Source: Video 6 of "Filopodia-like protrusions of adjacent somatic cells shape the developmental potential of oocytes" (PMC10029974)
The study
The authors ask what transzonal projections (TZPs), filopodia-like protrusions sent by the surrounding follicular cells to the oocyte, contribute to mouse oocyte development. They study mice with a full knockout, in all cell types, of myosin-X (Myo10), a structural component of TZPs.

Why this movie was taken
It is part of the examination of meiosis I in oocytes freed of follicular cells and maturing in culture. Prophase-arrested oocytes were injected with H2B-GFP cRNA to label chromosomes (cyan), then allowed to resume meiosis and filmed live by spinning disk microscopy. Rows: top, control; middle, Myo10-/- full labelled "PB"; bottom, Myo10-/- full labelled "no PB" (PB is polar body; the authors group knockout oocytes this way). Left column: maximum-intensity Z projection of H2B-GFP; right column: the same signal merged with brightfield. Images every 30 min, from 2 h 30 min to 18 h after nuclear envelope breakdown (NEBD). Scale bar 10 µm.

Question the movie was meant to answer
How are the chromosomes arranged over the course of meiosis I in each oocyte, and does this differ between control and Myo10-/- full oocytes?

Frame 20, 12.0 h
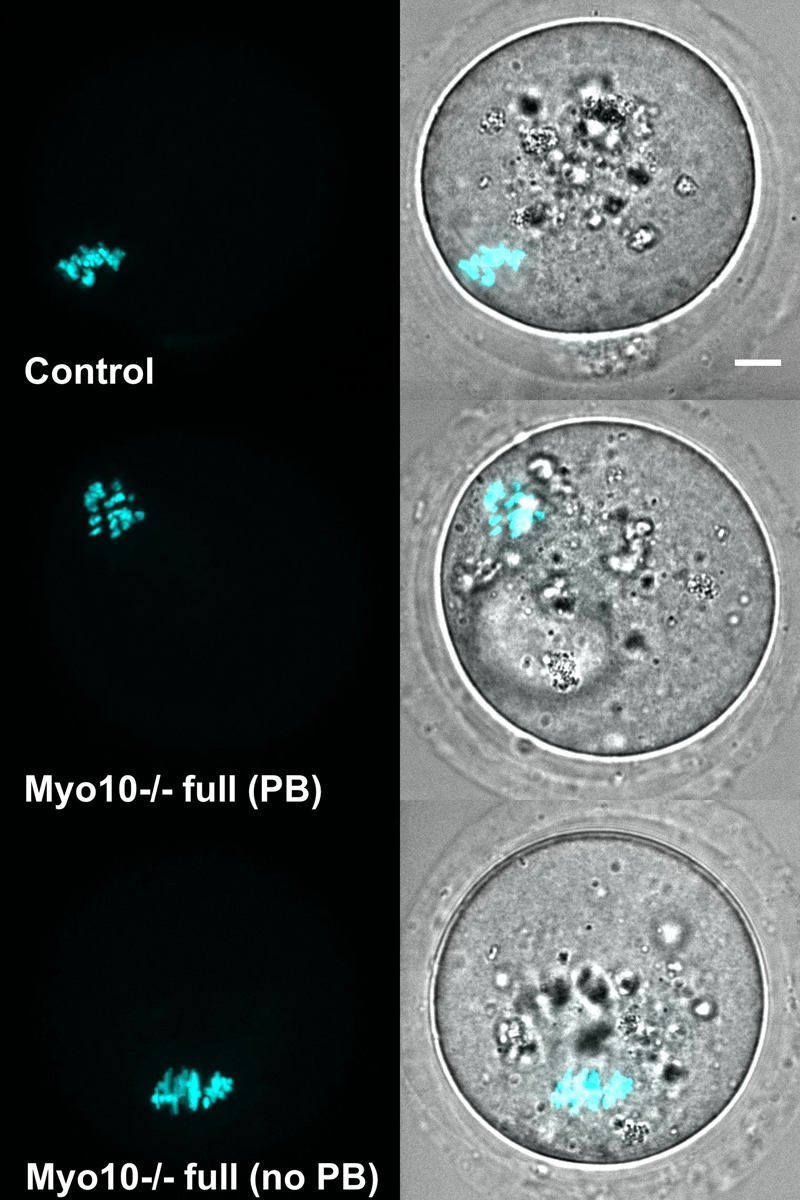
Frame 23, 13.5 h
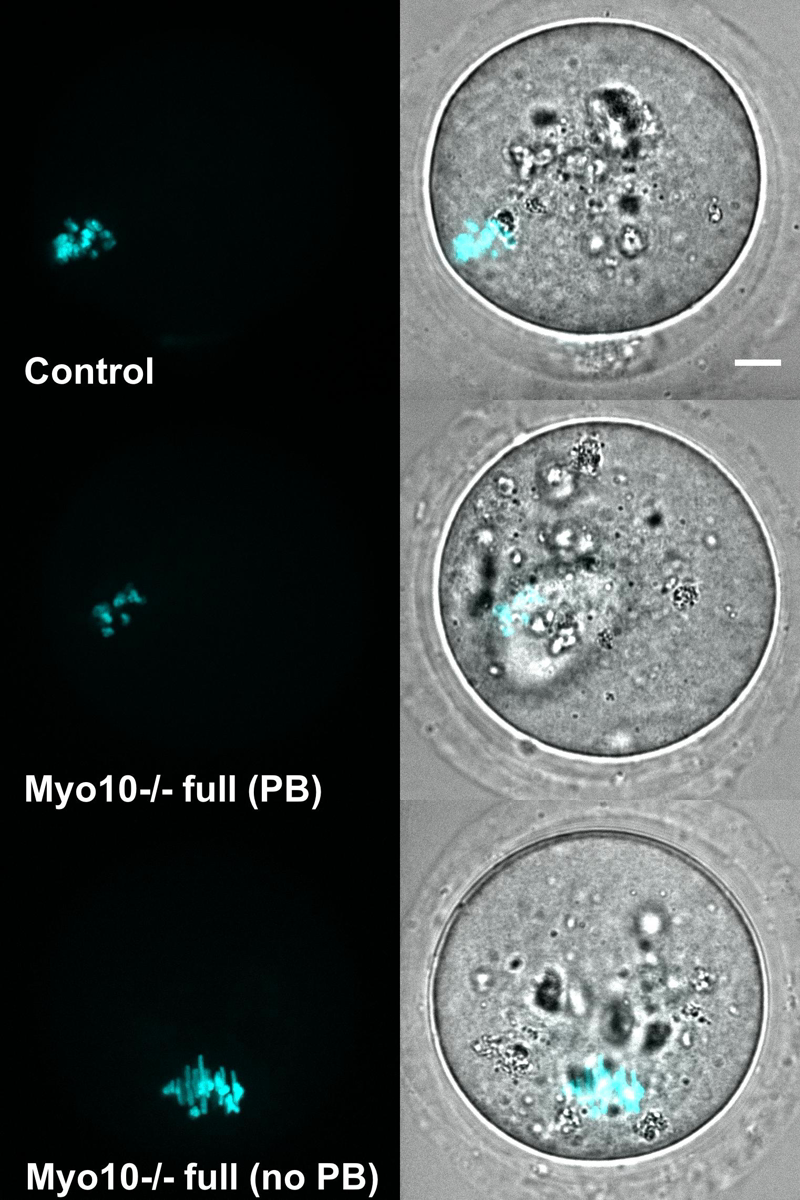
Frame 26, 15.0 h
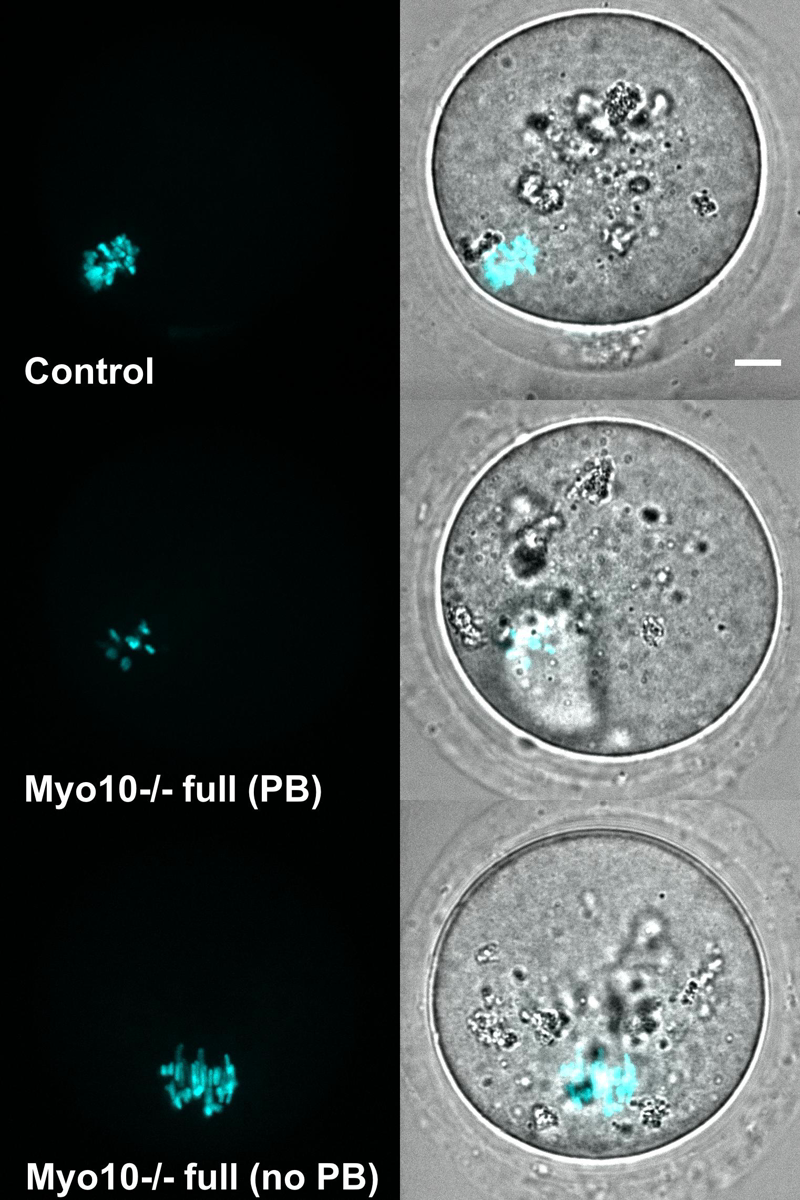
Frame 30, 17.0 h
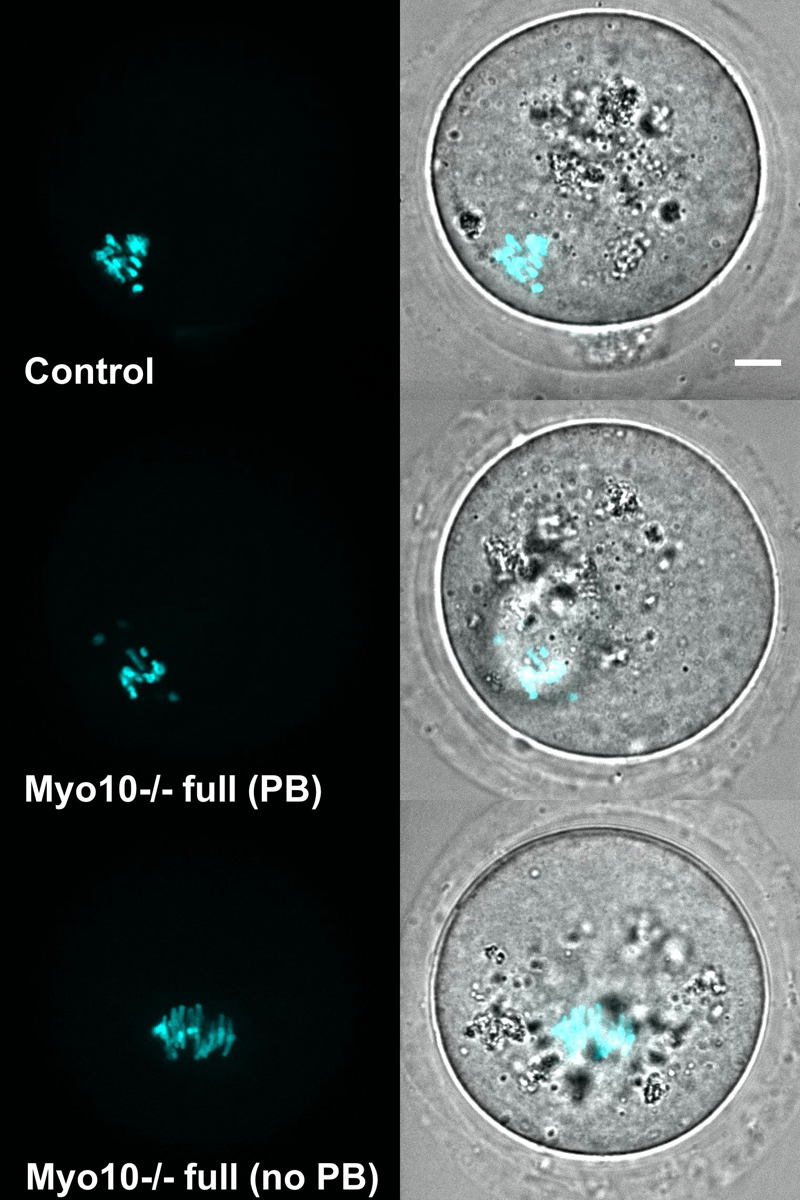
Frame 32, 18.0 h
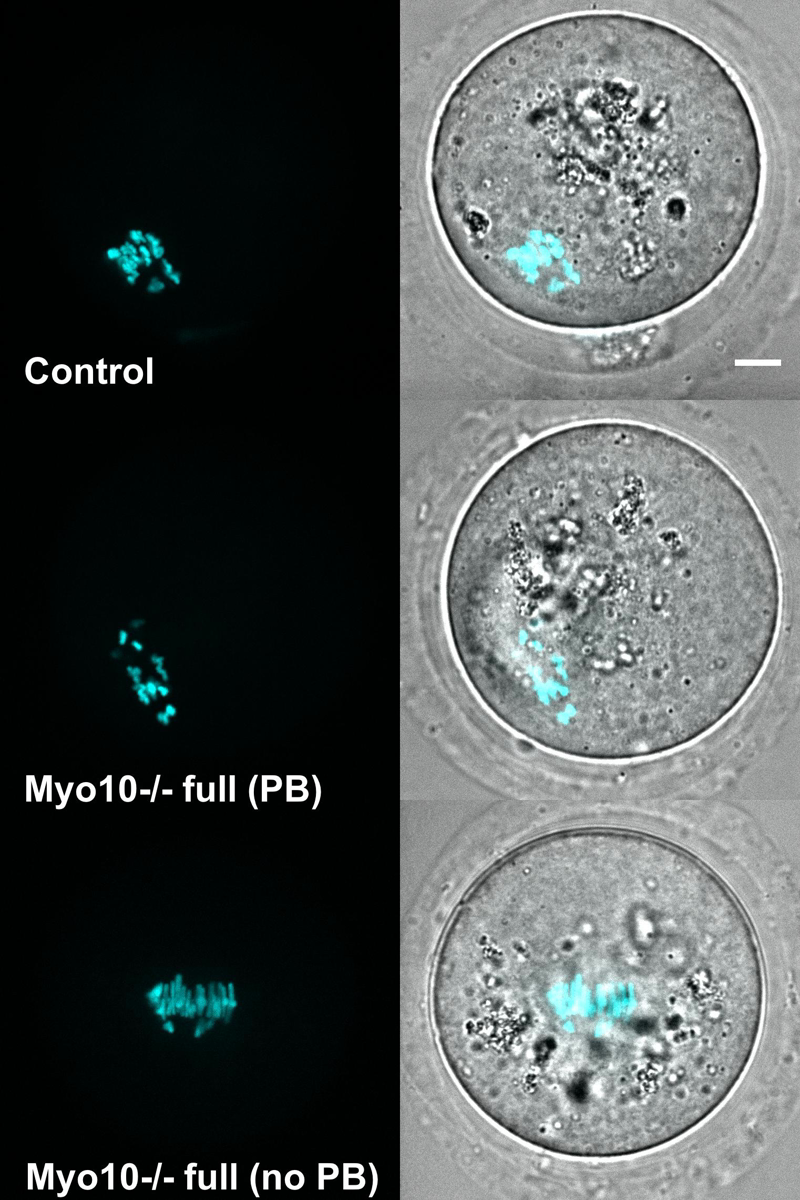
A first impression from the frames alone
Arrested metaphase I plate returns from the cortical side to the cell centre. Frames show: after hours at about 16-17 µm from the nearer cortex, the whole plate moves inward over about 3 h, ending roughly 36 µm from that cortex at the cell centre. It stays one plate of mostly parallel bivalents, and nearby granule clusters move much less, which argues against whole-oocyte rotation. Established knowledge: mouse oocyte spindles reach and stay near the cortex through actin-based forces, and cortical flows can act in either direction. Inference: migration and retention are separable, and this oocyte performs the first and loses the second, through reversed actin forces, failed cortical polarisation or ageing of a long arrest. An outward-only view of migration would miss this, and fixing at 16-18 h would wrongly suggest a spindle that never migrated.

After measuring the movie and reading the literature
Stalled egg chromosomes drift back toward the centre
In one mouse egg that never finished its first division, the chromosomes sat near the edge for hours and then, in the last three hours filmed, moved as one intact group back to what looks, in a flattened image, like the middle of the cell.

The deciding tests cannot be run here: there is no Z, tubulin or actin after 15 h, and no arrested control. What follows is one oocyte in projection.

Mouse oocytes divide unequally because the meiosis I spindle forms near the centre, migrates to the cortex by actin-based forces and divides there (source text). In the knockout oocyte that never extruded a polar body, the first reader saw the metaphase plate come back. I tracked it against the fitted oocyte edge.

The outward trip is ordinary: 2.8 µm from the centre at 3 h, 17.5 at 8 h, then 19-21 µm from 9 to 15 h. From 15 to 18 h the plate travels inward from 19.5 to 3.0 µm, about 0.1 µm/min. The oocyte itself moves less than 1 µm. The plate is still at full speed in the last frame, so the centre is where filming stopped, not a shown resting place.

A roll of the cell would turn the plate face-on; it stays edge-on, though orientation coherence is low and the plate widens by about 3 µm. Two lateral granule clusters stay put; two on the cortical side follow inward by 7-8 µm. So the plate outruns its surroundings, with some local flow the same way. A slide in depth is not excluded.

The interpretation is partly supported. Reaching the cortex and staying near it come apart in this one cell. Failed polarisation, reversed actin forces and ageing are not distinguished, and nothing ties the event to Myo10: oocyte-specific knockouts position spindles normally. Late culture or long arrest is the simpler trigger, but the support is mixed: the control's chromosomes drift inward about 6 µm late, with a weaker edge fit, while those of the knockout that divided do not.

No repeat was found in 2 movies. The arrested spindle in the tubulin movie stays cortical to 14.5 h and its pole moves slightly closer to the edge; the movie then ends. The brightfield movie does not show the late spindle.

Figs 4, 5 and S5 and the review history do not describe the return. The paper scores position up to 12 h and calls it normal; that holds at 12 h here. The nearest opened result is MII spindle detachment under Cdc42 block, 7/18 oocytes. What is left as new is a spontaneous metaphase I case, n = 1. It needs 3D tubulin and F-actin imaging past 15 h in knockout and arrested control oocytes.

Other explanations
1. Rigid roll of the whole cell or cytoplasm (about 5%). For: only XY is seen. Against: going from 19.5 to 3 µm needs roughly an 80° roll, which would turn the plate face-on; it stays edge-on and lateral granules do not translate.

2. Slide in depth to the top or bottom cortex without rotation (about 20%). For: no Z, saturated signal, plate widened during the move. Against: faint striations beside the plate in the brightfield plane at frames 30-32 (by eye only), steady sharpness. Not excluded.

3. Crossing toward the opposite cortex rather than re-centring (open). For: speed undiminished at the last frame. 'Return to centre' would become 'transit'.

4. Carriage by cytoplasmic flow (about 40% as a contributor, not exclusive). For: cortical-side clusters move 7-8 µm the same way and, by eye, start before the plate. Against: the plate moves more than twice as far; lateral clusters are still.

5. Late culture, phototoxicity or a failing cell as trigger (about 50%, not exclusive). For: late onset; 1 of 2 dividing oocytes also drifts inward. Against: the other does not; plate and cytoplasm look intact.

6. Selective retention failure from Myo10 or TZP loss (about 10%). No arrested control; the V5 arrested knockout keeps its spindle cortical to 14.5 h.

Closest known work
PMC3690527 (passages opened), the nearest I opened: dominant-negative Cdc42 detached MII spindles partly or wholly from the cortex in 7/18 oocytes (data not shown there); it cites Yi et al. 2011 for similar detachment with CK-666 or N-WASP knockdown. Same: a spindle already at the cortex leaves it. Left as new: a spontaneous case in metaphase I arrest, followed live for about 17 µm, in 1 oocyte.

PMC3523671 (Yi et al. 2011): not openable; known here only through checks.

PMC4966953 (passages opened): in MII, streaming driven at the actin cap is thought to push the spindle toward the cap; a possible mechanism whose loss could release it.

PMC8077531 (passages opened): oocyte-specific Myo10 knockout; normal MI position and about 97% off-centre MII spindles in both groups. Argues against a direct Myo10 cause.

PMC6168559 (passages opened): APCIN and MG132 used in MI; no return described in the passages read.

PMC9993042 (abstract and passage opened): Plk1 and Cdc42 in cortical polarity; no return in the passage read.

Inward drift in ageing MII eggs is recalled; checks surfaced no direct source, so it stays a lead. Ten searches in the open collection only.

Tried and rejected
- Drift of stage or oocyte, and repeated frames: rejected.
- Rigid roll: made unlikely by plate shape.
- Grid patch tracking: too noisy to carry weight; cluster tracking used instead, one tracker discarded.
- V5 as a repeat: ends too early, and shows retention to 14.5 h.
- V4 as a repeat: late spindle not locatable.
- H2B intensity as depth cue: saturated.
- General late inward drift of all oocytes: not supported, 1 of 2 dividing oocytes.
- Myo10-specific cause: no arrested control; oocyte-only knockout normal.

